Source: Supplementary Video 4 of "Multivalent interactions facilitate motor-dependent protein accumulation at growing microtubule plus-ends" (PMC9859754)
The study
The authors mix purified fission yeast proteins with microtubules in a flow cell, without cells. The proteins are Mal3 (an end-binding protein), Tea2 (a kinesin motor that walks towards microtubule plus-ends) and Tip1 (its cargo). They test how the three assemble on microtubules, with and without a crowding agent.

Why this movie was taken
It shows all three proteins with a short, stabilized (GMPCPP) microtubule seed in 5% PEG-35k, the crowding agent, with no soluble tubulin. Unlike in a companion movie, the seed is not anchored to the glass. Tip1 carries GFP. The colours are not explained; cyan is probably Tip1:GFP and magenta probably the fluorescently labelled seed. Single fluorescence view, probably TIRF. The printed clock runs from 00:00 to 04:40, probably minutes:seconds. Scale bar 5 µm.

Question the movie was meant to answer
When the seed is not fixed to the glass, what do the seed and the Tip1:GFP signal do over time under crowding conditions?

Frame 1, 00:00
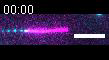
This is a purified end-tracking machine on a single microtubule. Mal3 binds the lattice and helps load Tea2, a kinesin that spends ATP walking to the plus end with its cargo Tip1. In fission yeast this delivery helps position growth sites at the cell tips. PEG crowds the proteins and favours their weak, multivalent contacts, so they may condense. The GMPCPP lattice resists depolymerization and there is no soluble tubulin to extend it, so any movement of the seed must come from motors, flow or diffusion. Because the seed is free, Tea2 held on the glass or in surface-bound condensate could push it minus end first.

Tip1 is already strongly polarized: its GFP signal concentrates at one end of the roughly 7 µm seed, probably the plus end, and is weak along the rest of the lattice. Further Tip1 foci, about 1 µm apart, continue beyond that end in line with the seed. Without tubulin they are unlikely to sit on new microtubule. My guess is that they are condensate shed by a seed that was already gliding, or a Tip1-rich thread broken into droplets. Chance adsorption to the glass fits their alignment poorly. One frame cannot show motion; if the guess is right, the seed should move away from the foci.

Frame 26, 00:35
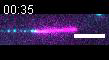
The seed is gliding, and it leaves Tip1 behind as it goes. Both ends advance together by about 1.4 µm in 35 s (roughly 40 nm/s, fairly steady), and the seed keeps its length, so this is transport rather than growth. The older Tip1 foci and a distant spot stay put, which argues against stage drift, and the sustained directional motion argues against free diffusion. The Tip1-rich end trails, as expected if surface-held Tea2 walks toward the plus end and drives the seed minus end first.

This supports the earlier guess that the row of foci is shed material. The newly vacated track now carries Tip1: a focus remains near where the seed end began, and fresh signal links it to the retreating end. That end stays bright, so Tea2 is probably still delivering Tip1 as some is lost. Around 00:29 the fresh trail is a closely beaded thread; by 00:35 it shows clearer gaps, perhaps a liquid-like thread breaking into droplets, though the resolution is marginal.

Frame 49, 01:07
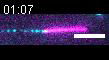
The motor-driven seed keeps gliding and keeps paying out Tip1 from its trailing end. Both ends advance another 1.5-1.6 µm in 32 s, about 45-50 nm/s and close to the earlier rate, so the material left behind does not noticeably hold the seed back. The length is unchanged, and no lattice-like seed signal shows in the trail, so the seed is shedding Tip1-rich material rather than pieces of lattice.

Tip1 stays where it is dropped: the focus just behind the end at 00:35 holds its place, and a second forms about 0.65 µm farther along where the end passed at about 00:44, then stays there. The gap between these two is already open when the end clears it, so Tip1 is probably laid down in steps here. The next stretch keeps faint Tip1 between its foci, so breakup of a thread could still contribute. An older focus between brighter neighbours fades, perhaps by losing Tip1, since uniform bleaching should dim them all. The trailing end remains bright, so Tip1 delivery, probably by Tea2, roughly keeps pace with loss.

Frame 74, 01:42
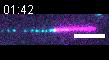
Tip1 is now seen travelling along the lattice to the trailing end, the direct sign of the delivery inferred so far. From about 01:22 a faint Tip1 patch runs back through the middle of the seed, opposite to the glide, and nears the trailing end at about 01:50. It moves at roughly 70 nm/s over the glass and 110 nm/s along the lattice. A patch fixed to the glass or carried with the seed could not do this. Tea2 walking with its cargo would, and since Tea2 and Tip1 move toward plus ends in fission yeast (PMC2869355), the trailing end is probably plus. Tip1 also grows denser along the lattice toward that end.

The seed meanwhile glides on, minus end first on this reading. Both ends move another 1.4-1.6 µm in 35 s, about 40-45 nm/s, and length stays near 7 µm.

The Tip1 streak at the rear straddles the seed end, so much of it is still on the lattice. Behind it, two newer foci sit about 0.65 µm apart and stay put. Each separates as the end clears it, which favours stepwise deposition over breakup of a long thread. In the older trail, faint Tip1 between foci disappears while a neighbouring focus persists; it may have merged or dissolved.

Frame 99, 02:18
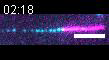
The seed keeps gliding away from its Tip1 trail, still probably driven by surface-held Tea2. Both ends advance about 1.4 µm in 36 s (roughly 40 nm/s) at unchanged length, so the motors have not slowed. From about 02:06 the leading part tilts slightly off the old line. The tip ahead of the last motor contact is probably free to swivel, so the next attachment can redirect the seed.

The streak around the seed end at 01:42 has resolved into two stationary foci about 0.65 µm apart, with newer Tip1 linking them to the trailing end. A shallow gap appears as the end clears them, by about 01:50, and deepens until about 02:12 when the end is more than 1 µm away. Continued deepening suggests that this stretch drew itself into droplets after being laid down, although loss of Tip1 from the gap would look the same.

Older foci lose Tip1 unequally. One that was bright at 01:42 falls to about half by 02:18, and a smaller one between brighter neighbours also dims by about 40%, while the brightest old focus is unchanged. Such uneven loss argues against bleaching alone. Protein may be passing from small droplets to larger ones (ripening), or simply dissolving; no survivor clearly gains, which gives ripening no support here.

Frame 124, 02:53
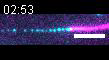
The seed is still driven away from its Tip1 trail, probably by surface-held Tea2, but the drive briefly fails. The trailing end advances about 1.1-1.2 µm in 35 s (roughly 35 nm/s): at the usual pace until about 02:30, hardly at all from about 02:32 to 02:44, then faster again. While it lingers, Tip1 at the seed end brightens by about a fifth, as expected if delivery continues while shedding stops. When the lattice pulls out, that Tip1 stays behind as a bright streak. Local drag or too few engaged motors could cause the pause.

Delivery is visible again: a bright Tip1 patch starts back along the lattice at about 02:28, some 4-5 µm ahead of the trailing end, and closes on it at roughly 100 nm/s over the glass. It keeps moving while the trailing end is paused, so Tea2 on the lattice probably still walks even when the motors that push the seed do not.

The focus left near the 02:18 end position was already separating as the end passed it, without first forming a long thread, so stepwise release gains weight.

The leading part bends farther off the old line, consistent with motors steering it. Its tip leaves view at about 02:30, so length can no longer be checked. In the trail, one older pair dims while most foci stay put.

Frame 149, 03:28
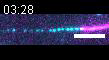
The seed keeps gliding and paying out Tip1, and its drive has recovered from the earlier hesitation. Its trailing end moves about 1.8 µm in 35 s (roughly 50 nm/s), with no comparable pause, so whatever held it before was temporary, perhaps local drag or a brief shortage of engaged Tea2.

From about 02:57 a second kind of Tip1 patch appears under the seed, 3.5-4 µm ahead of the trailing end. It stays in one place on the glass while the lattice slides over it, unlike the patches that run toward the end. It is probably Tip1-rich material caught on the surface, perhaps with Tea2 that also pushes the seed; neither is labelled there.

The Tip1 dropped after the pause lies behind the seed as a nearly continuous streak. Only a shallow gap opens in it by about 03:24, when the seed end is more than 1 µm away, leaving foci about 0.5-0.8 µm apart. This late gap keeps thread breakup possible for densely loaded stretches, without replacing stepwise release. The newest stretch is dimmer than the material left around the pause, as expected if a similar Tip1 supply is spread over more track.

Newer foci lie slightly off the old line, so the trail records the seed's curved path. Among older foci, some fade strongly while the brightest persists, compatible with dissolution or ripening.

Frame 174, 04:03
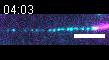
The seed keeps gliding off its Tip1 trail. Its trailing end advances about 1.9 µm in 35 s (roughly 55 nm/s), at or slightly above the earlier rates and without a clear stall.

The seed end now closes on the Tip1 patch held on the glass beneath the lattice. That patch brightens steadily, and by about 03:39 it merges with the end signal so that Tip1 covers the last 1.5-2 µm of the seed; by 03:58-04:03 only about 1 µm is left between them. The patch keeps its place while the lattice slides over it, so its shift relative to the seed simply equals the gliding speed and does not itself show which end is plus. Its growth suggests that Tip1 travelling along the lattice, probably with Tea2, is caught there before it reaches the end. The amount right at the end is somewhat lower for a while, which fits such capture.

Two new foci, about 0.8 µm apart, separate close behind the end at about 03:42 and 03:55, without first forming a long streak. Stepwise release therefore dominates in this stretch. Older foci mostly stay put, and several fade further.

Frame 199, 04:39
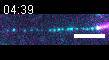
The seed's drive falters: the trailing end moves only about 0.6 µm in 36 s, nearly all by about 04:19, then scarcely moves. It slows as it runs over the Tip1 patch held on the glass. That patch may tether the end, or the end may have reached the last surface-held Tea2 able to push it; motor loss or drag on the unseen leading part is equally possible.

One new Tip1 focus separates by about 04:15, roughly 0.8 µm from its predecessor and without a long streak. It lies where the glass-held patch was, so this focus was probably seeded on the surface before the seed end arrived. That offers a reason why deposition is stepwise: Tip1 may be left at points already stuck to the glass.

At the stalled end Tip1 draws in to a compact spot that brightens slightly, as expected if delivery goes on without shedding. The two foci before the newest one lose roughly a quarter to a third of their Tip1 after about 04:22, while the newest and some older ones hold. Loss therefore does not simply follow age, which fits uneven dissolution or ripening better than bleaching alone.

Overall, the free seed glides at roughly 40-50 nm/s with pauses, shedding Tip1 into separate foci.

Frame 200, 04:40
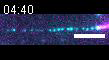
The system does not visibly change in this last second. The trailing end of the seed stays where it was, still capped by a compact Tip1 spot, and the shed foci hold their places. Even at its usual 40-50 nm/s the seed would move only about 0.05 µm, too little to see here, so this frame cannot show whether the motors have re-engaged after the stall.

Individual foci look slightly brighter or dimmer than a second ago, but single frames fluctuate by about this much, so no gain or loss of Tip1 should be read from it.

The positions are the firm evidence: separate Tip1 foci still mark the seed's path, as expected if surface-held Tea2 drove it minus end first while Tip1-rich, probably condensed material stayed behind.

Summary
Mal3, Tea2 and Tip1 act here as a plus-end delivery system that also moves its own track. Tea2 walks toward the plus end, so motors held on the glass, directly or through condensate, would push a free seed minus end first. Faint Tip1 patches run along the lattice toward the trailing end (clearest at about 01:22-01:50 and 02:28-02:55, roughly 100-150 nm/s along the lattice). This supports calling that end plus, although no motor or polarity label confirms it.

At 00:00 Tip1 is already concentrated at one end of the roughly 7 µm seed, with foci beyond it. The seed then glides away from that end, which trails. Its length is unchanged while both ends are visible (to about 02:30), so this is transport, not growth. The trailing end travels about 11.4 µm by 04:40, averaging about 40 nm/s. It pauses around 02:32-02:44, recovers to about 50-55 nm/s by 03:28-04:03, and nearly stops after about 04:19.

Tip1 is left on the path, mostly as foci that separate as the seed end passes. They keep their places, but most lose Tip1, from about a fifth to three quarters. The trailing end stays bright and gains only modestly, so delivery probably roughly balances shedding.

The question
The unanchored seed glides in one direction, and Tip1 stays concentrated at its trailing end, probably the plus end, while being shed as a row of stationary foci about 0.5-1 µm apart. The movie answers this descriptive question clearly: 00:00 and 01:07 show both ends moving together, and 02:53, 04:03 and 04:40 show the trail lengthening while older foci hold their places. Stationary foci argue against stage drift, and sustained direction argues against diffusion.

The companion movie with an anchored seed is a useful contrast. There Tip1 also moves along the lattice toward one end, but the seed stays put and the Tip1 body at that end grows about threefold in ten minutes, roughly doubling in the first 4 min 40 s. Gliding thus turns a growing end droplet into a trail.

The mechanism is answered only partly. Mal3 and Tip1 are reported to phase separate (PMC9859758), but Tea2 drive, end polarity and the liquid nature of these foci are inferred here, the leading tip leaves view, and there is no control without PEG, Tea2 or ATP.

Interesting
1. Shed Tip1 forms foci at fairly regular spacing, and most gaps are already open when the seed end passes, which favours stepwise release. The focus that separates at about 04:15 lies where a Tip1 patch had sat on the glass under the seed since about 02:57, so surface-held Tip1 may set some positions. Later gaps (after 01:50 and about 03:24) leave room for a liquid thread breaking up. Confidence is moderate. Faster imaging, FRAP and varied surface passivation or gliding speed could separate these.

2. The final slowing occurs as the trailing end runs over that glass-held patch. Condensate might tether the seed, or its last pushing motors might be there. Tip1 abundance alone is unlikely to stall it, since the end is about as bright at about 03:00 while gliding at full speed. One clear case gives low confidence. Many seeds, an optical trap and titrated Tip1 would test cause.

3. Neighbouring foci fade unequally: the bright one left of the early gap keeps about 80% of its signal from 00:00 to 04:40, while others fall to a quarter or a third. Bleaching alone should not do this, so Tip1 probably dissolves from some foci. No survivor clearly gains, so ripening is unsupported. Single-frame flicker and compression limit small changes. Raw intensity traces, bleaching controls and labelled Tea2 and Mal3 would help.

